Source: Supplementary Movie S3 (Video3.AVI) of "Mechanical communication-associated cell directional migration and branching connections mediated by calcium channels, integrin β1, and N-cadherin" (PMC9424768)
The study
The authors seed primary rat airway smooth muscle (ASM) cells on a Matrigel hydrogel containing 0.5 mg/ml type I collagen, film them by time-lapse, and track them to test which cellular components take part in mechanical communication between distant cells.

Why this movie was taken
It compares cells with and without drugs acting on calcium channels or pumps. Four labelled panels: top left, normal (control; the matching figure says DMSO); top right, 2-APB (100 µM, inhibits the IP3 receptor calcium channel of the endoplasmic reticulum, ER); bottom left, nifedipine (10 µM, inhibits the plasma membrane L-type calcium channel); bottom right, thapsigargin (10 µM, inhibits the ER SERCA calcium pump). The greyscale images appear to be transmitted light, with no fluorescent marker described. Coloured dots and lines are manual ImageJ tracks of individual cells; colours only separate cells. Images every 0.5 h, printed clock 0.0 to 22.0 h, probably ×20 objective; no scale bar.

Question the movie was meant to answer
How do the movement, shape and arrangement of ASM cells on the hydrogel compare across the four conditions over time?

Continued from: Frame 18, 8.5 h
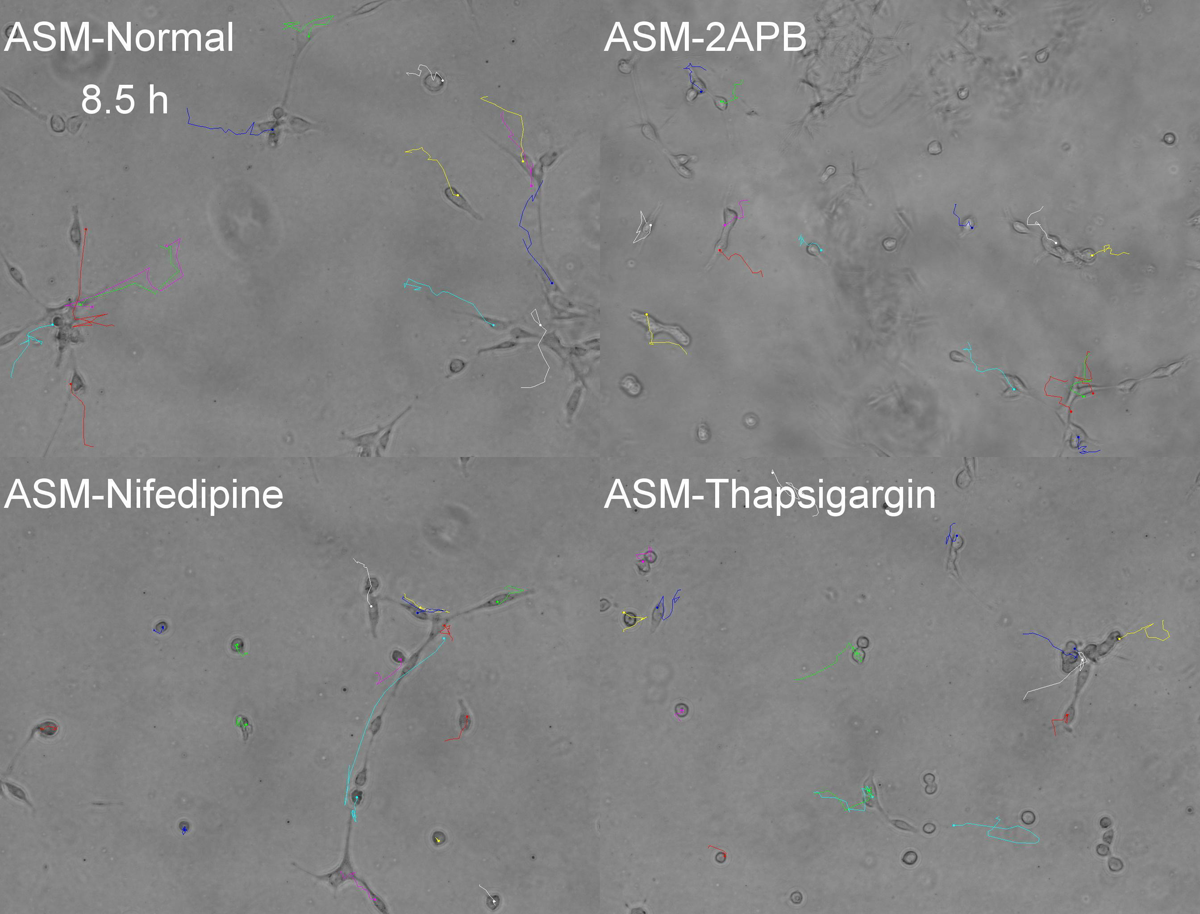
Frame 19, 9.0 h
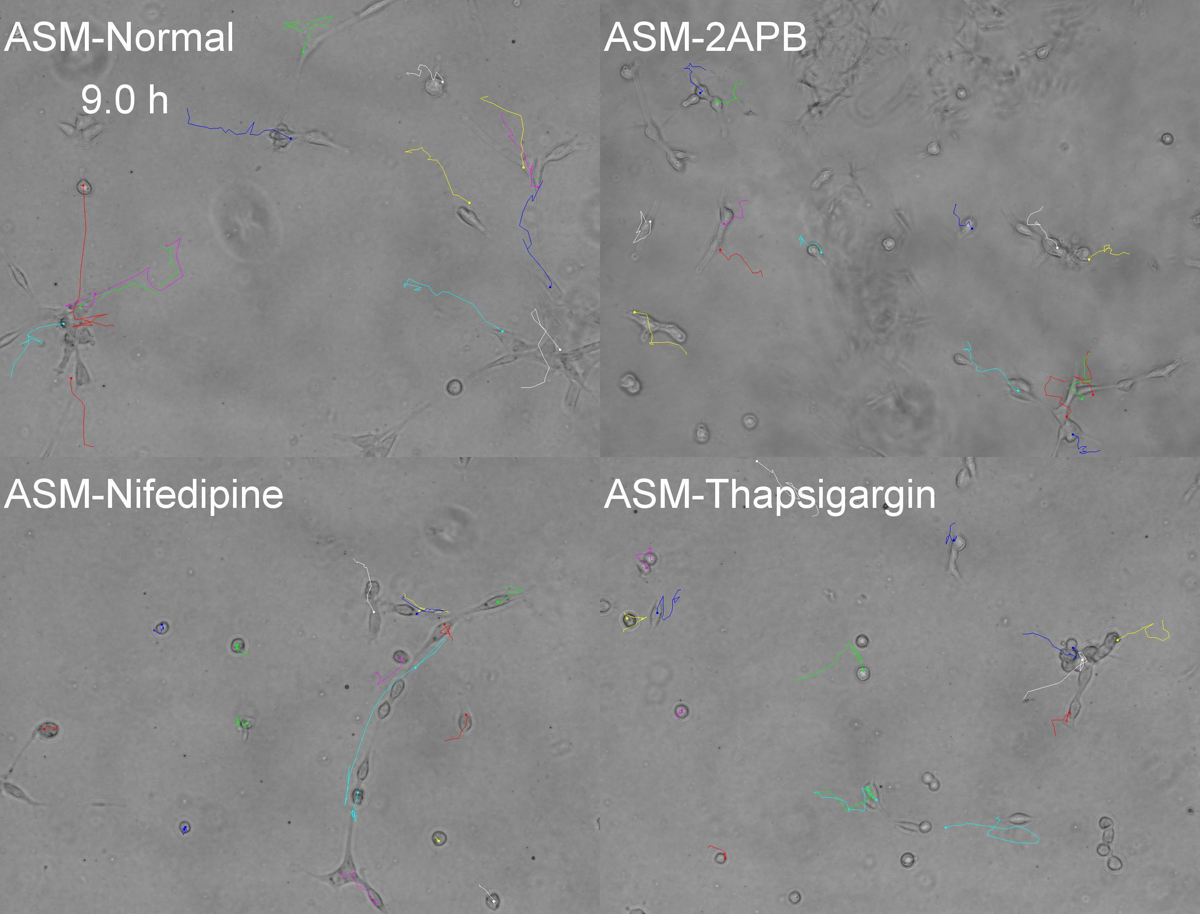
Control cells are again letting go and regripping, so the hubs remain dynamic. The elongated cell above the left-hand cluster travels farther away and rounds up, while the cells of the doublet above it spread. The upper-middle group loses its long link to the cell above. Meanwhile, the lower cells send a long process back toward the star-like hub, apparently restoring the broken bridge. Redistributed tension among young adhesions would fit, though both round cells could be preparing to divide.

Under nifedipine, the outer cell of the upper branch lets go of the main line and shortens against the neighbouring spindle pair, so the branch changes partners rather than simply loosening. Two cells within the line draw close together. The chain is still exchanging cells in the drug.

Under 2-APB, two upper neighbours touch and a sphere lengthens. Lower-right cells close up, and the thin upper-left link persists.

Under thapsigargin, a touching pair separates into two isolated spheres, and a spindle meets a rounded cell that had been travelling toward it. The sphere that had left the lower-right group flattens into a spindle again, so rounding is reversible in at least one cell despite SERCA block.

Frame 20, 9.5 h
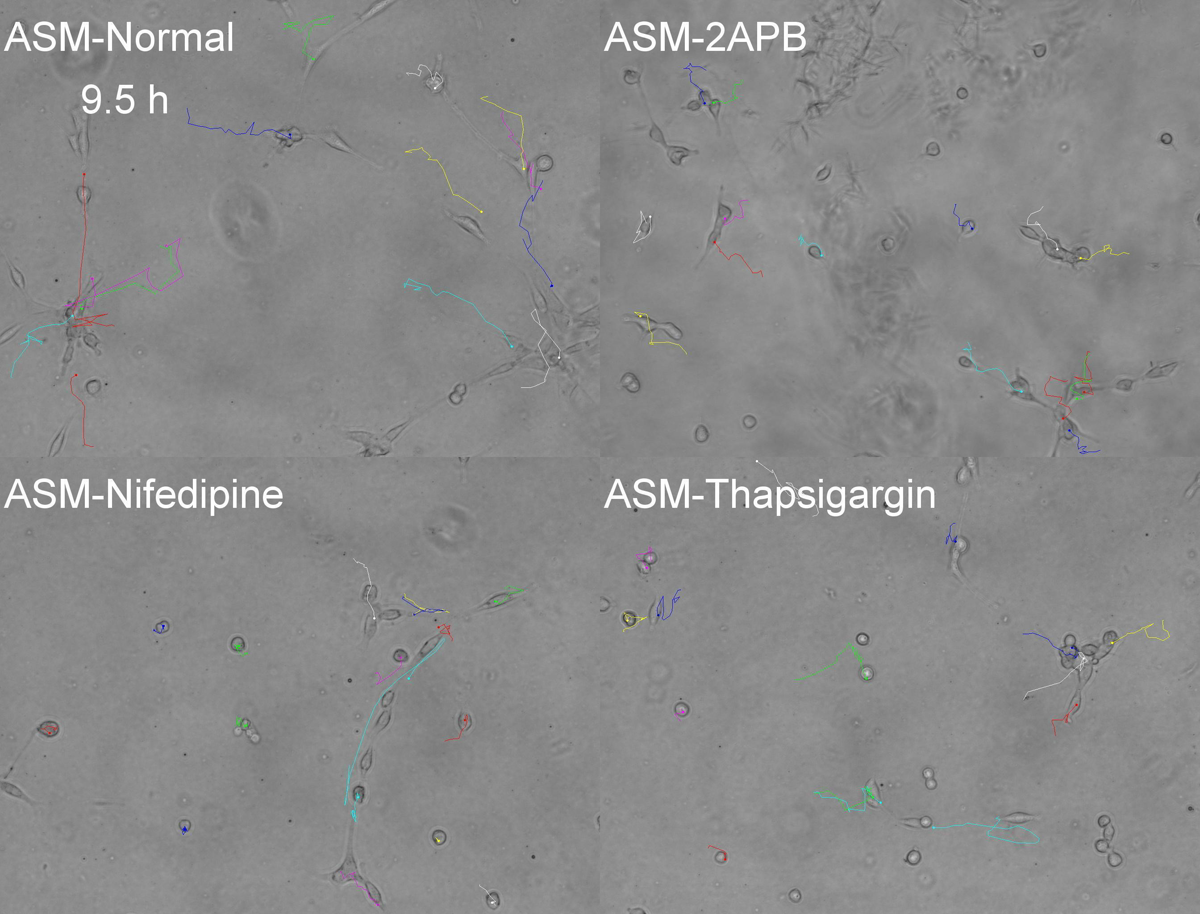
Control cells are realigning along existing axes even while some stay rounded. The cell that had rounded up above the left-hand cluster is still round with only a short taper, but the spread cells above it lengthen down toward it, in line with the cluster. That rounding may therefore be preparation for division rather than departure. The round cell beside the lower bridge becomes a touching doublet, so division is likely; two other control cells round up nearby or within chains.

Under nifedipine, the network splits at its upper end. The line's top cell draws down and loses its link to the outer spindle, while the upper-left trio compacts and stays separate. Cells along the remaining line spread more evenly, as if tension had shifted toward the lower anchor. One isolated cell, blebbing for hours, pushes out several rounded lobes of unequal size. Cortical contraction without firm spreading would produce this; it is not a clear division.

Under 2-APB, the left cell of the lower-right group reaches the hub through a thick process, although changed focus may exaggerate this. Its integration shows slow but continuing assembly. Thapsigargin cells mostly stay round and local, with little net rearrangement.

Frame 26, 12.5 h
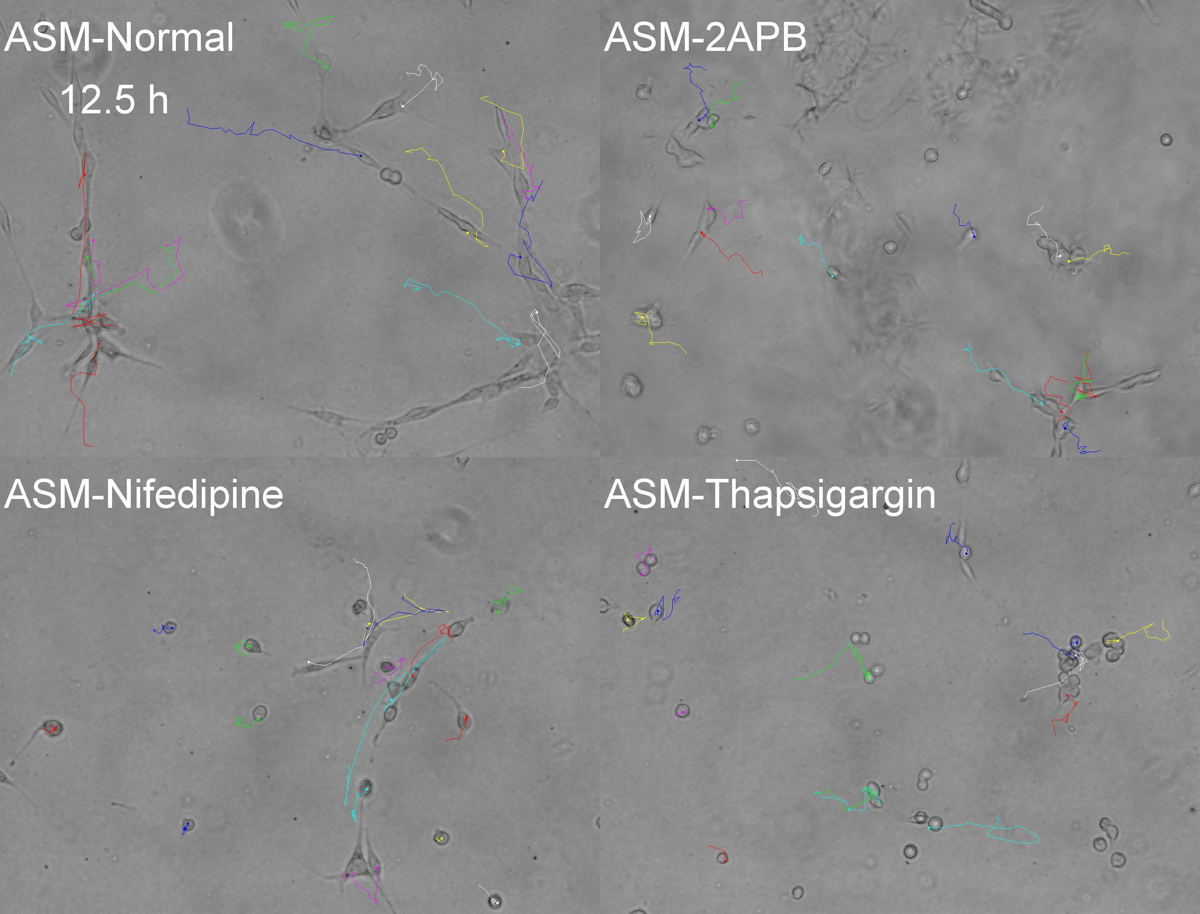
Control cells are consolidating bridges into a network while apparently dividing within it. The daughters of the lower doublet elongate into the bridge by 10.0 h, adding cells to a link that then thickens. Above, separate spindles join into a long diagonal chain to the right-hand group by 11.0 h, and the compact upper cell spreads and connects too. The sphere that had stayed round in the left column and others in the diagonal chain then become doublets, consistent with mitotic rounding; the latest doublet interrupts the diagonal, so division can loosen a chain temporarily.

Under nifedipine, the upper-left trio re-extends into a branch, but the main line opens a gap as its middle cells gather upward, contradicting my suggested shift toward the lower anchor. The blebbing cell withdraws its lobes into one smooth cell.

Under 2-APB, the lower-right hub persists, two smaller groups compact and the thin upper-left link fades.

Under thapsigargin, most remaining spindles round up and the large cluster becomes loosely packed spheres, although upper cells keep some processes. Several spheres become doublets: the two that separated at 9.0 h do so by 10.5 and 12.5 h, and others appear in the cluster by 11.0 h. Division can therefore probably still occur, but these new cells stay round, unlike control daughters that rejoin chains. Failure to respread after division, from weakened adhesion or calcium-store stress, could thus feed the loss of shape.

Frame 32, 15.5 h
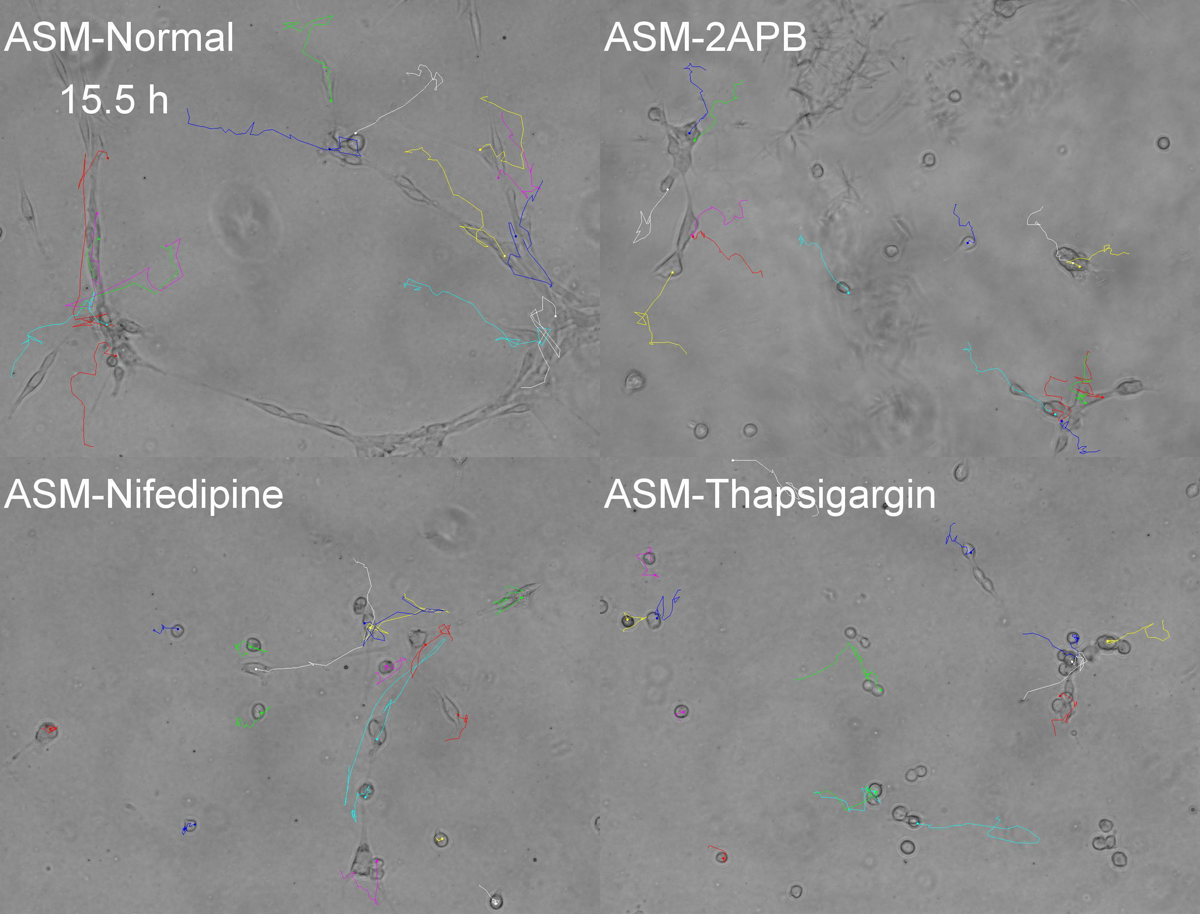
Control cells have turned separate hubs into one connected network, while 2-APB cells build a second multicell chain. In the control, the lower bridge and the left-hand cluster reach toward each other and form a continuous long arc by about 15 h. Two spindles draw back into the upper-middle hub, and the diagonal that a doublet had interrupted is elongated again. Brief doublets in the right-hand chains are likewise absorbed, so probable division does not break the network for long.

Under 2-APB, a spindle first extends to the rounded group below, which travels up along that axis; by 15.5 h the spindle also joins the upper group and draws in another cell. This chain is about a quarter of the field width long, shorter than the lower-right line at 6 h, which has since drawn into a hub. Assembly is sparse and partly delayed, not blocked, though many spheres remain still.

Nifedipine cells are losing cohesion: one leaves the upper-left branch for a distant round cell, and gaps persist in the main line. A cell near the upper end rounds up and becomes a doublet at 13.5 h, whose cells elongate toward the outer spindle by 14.0 h, so one loss of contact accompanies probable division. Maintaining tension may need L-type entry, but low cell density could also explain it. Thapsigargin cells stay mostly round; one tapered upper pair is an exception.

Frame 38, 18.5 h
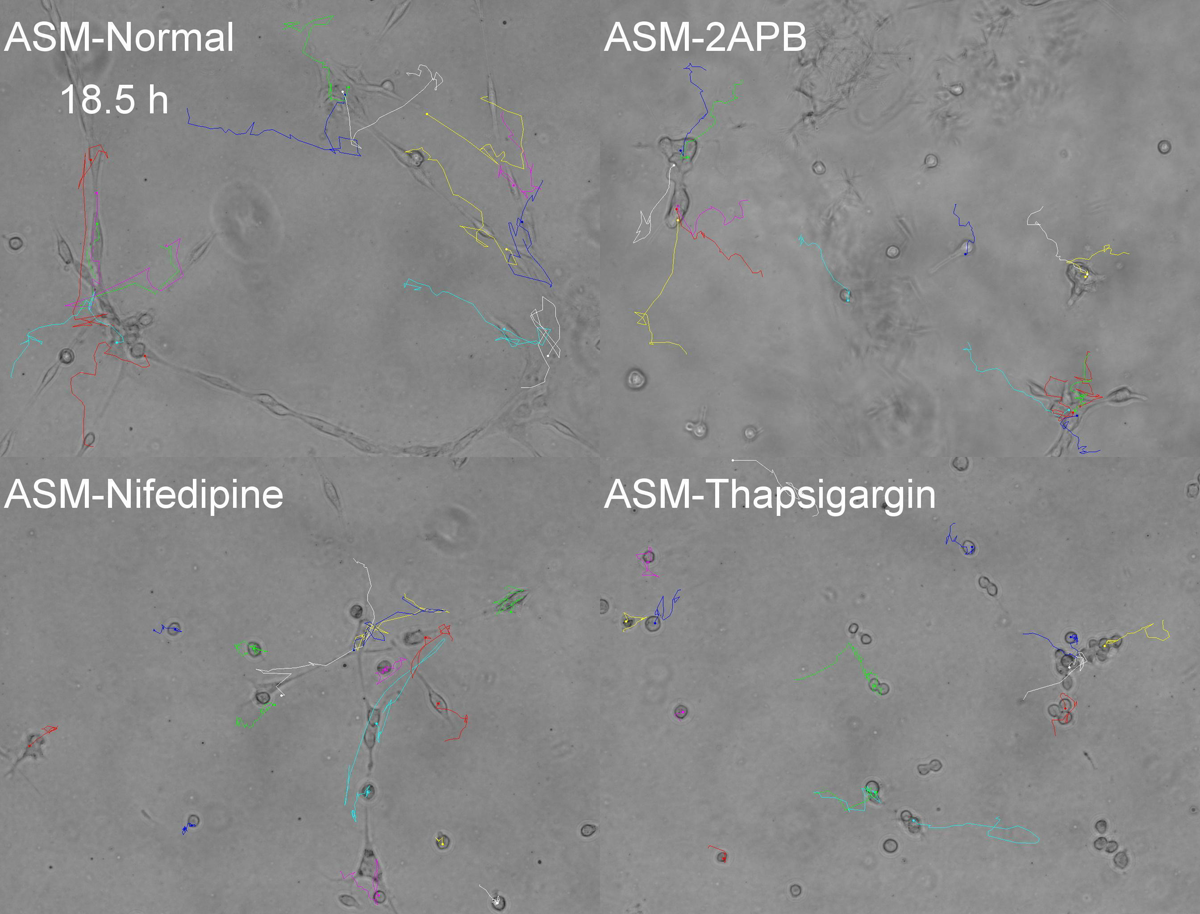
Nifedipine cells have rebuilt a long-range network, so my suggestion that maintaining tension may need L-type entry now looks wrong. The upper cells gather into a star-like hub that rejoins the main line. The cell that had left for a distant neighbour stays linked to that hub by a long process, and spindles on the other side connect too. Low density probably delayed this.

In the control, the long arc holds while the left-hand hub exchanges cells. From about 17 h, one cell walks out along an upper diagonal and another downward, while an outer spindle moves in. A rounded cell at the hub becomes a small group, probably by division. The upper-middle hub moves up toward its neighbour and spreads.

Under 2-APB, the long chain shortens into a compact column, consistent with contraction, and a few cells grow processes. Under thapsigargin, the last tapered upper cells, already a pair at 15.5 h, withdraw most of their processes and round into a doublet by about 17.5 h, leaving almost no spread cells; weakened adhesion or store stress would fit.

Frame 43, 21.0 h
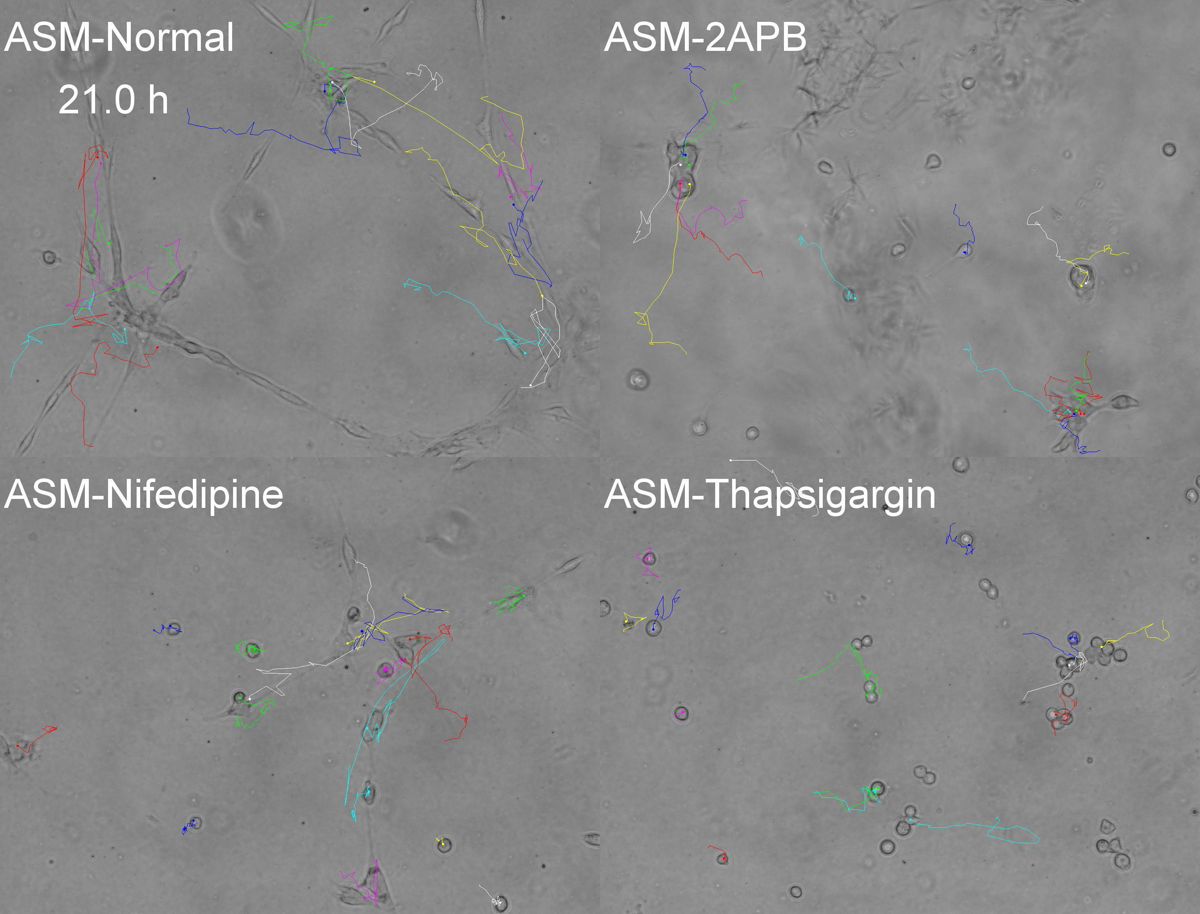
Control cells are drawing their network into thicker, straighter cables. Around the left-hand hub, cells line up into a stout upper column, spindles radiate from the hub, and the arc stays unbroken and thickens near it. Sustained actomyosin pull through cells and aligned matrix would explain this. Traffic continues: one cell from the right-hand group travels to the upper hub, while cells along the diagonal slide down toward the right.

Nifedipine cells also pull inward: the spindle above moves down to the hub, and a right-hand cell rejoins it. A second spindle moves out from the upper-right one by 20.5 h, when a long process still ties that side to the hub, while the left-hand cell shortens. By 21.0 h several fine strands look fainter at once, so a slight focus change could mimic loosening. The lower half of the vertical line clearly persists, but its strand up to the hub is hard to see. L-type block thus leaves contraction and linking possible, with side-branch stability uncertain.

Under 2-APB, the upper column compacts further, the right-hand group rounds up and loses its processes, and no new bridge forms. My "delayed" reading now needs qualifying: contraction continues, but outward extension is not catching up. Thapsigargin cells remain almost all round, with only local shifts, showing no recovery of spreading.

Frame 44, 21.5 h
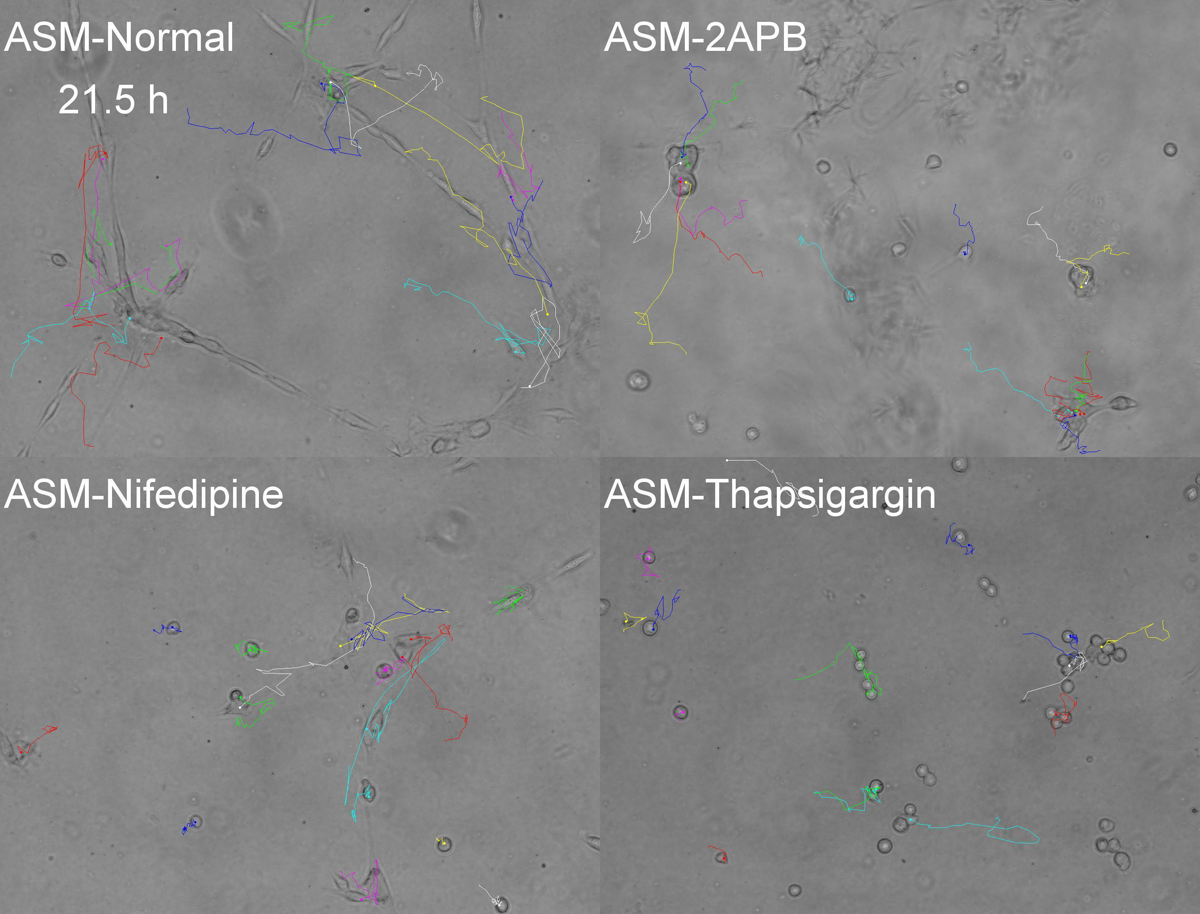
Round thapsigargin cells can still gather locally even though they have lost their spread shape. The upper pair of spheres shifts down by about one and a half cell diameters and turns to meet the pair below, making a row of four with no visible processes. Nearby cells move much less, so whole-field drift is unlikely. Short-range adhesion, residual contraction or pull through the gel could each do this, but no long-range bridge results.

Control cells keep straightening the network while exchanging links. The left-hand column closes up around its neighbouring spindle, and cells along the right-hand diagonal line up more tightly. A spindle below the upper hub moves up toward it and shortens. The arc is less secure than I described: its lower cells shift and two look rounded, with a thinner stretch beside them, which would fit tension loss or preparation for division.

Under nifedipine, the two upper-right spindles, already joined end to end at 20.5 h, stay linked and lengthen, so this pair holds together in the drug. The 2-APB groups stay compact and send out no new bridge.

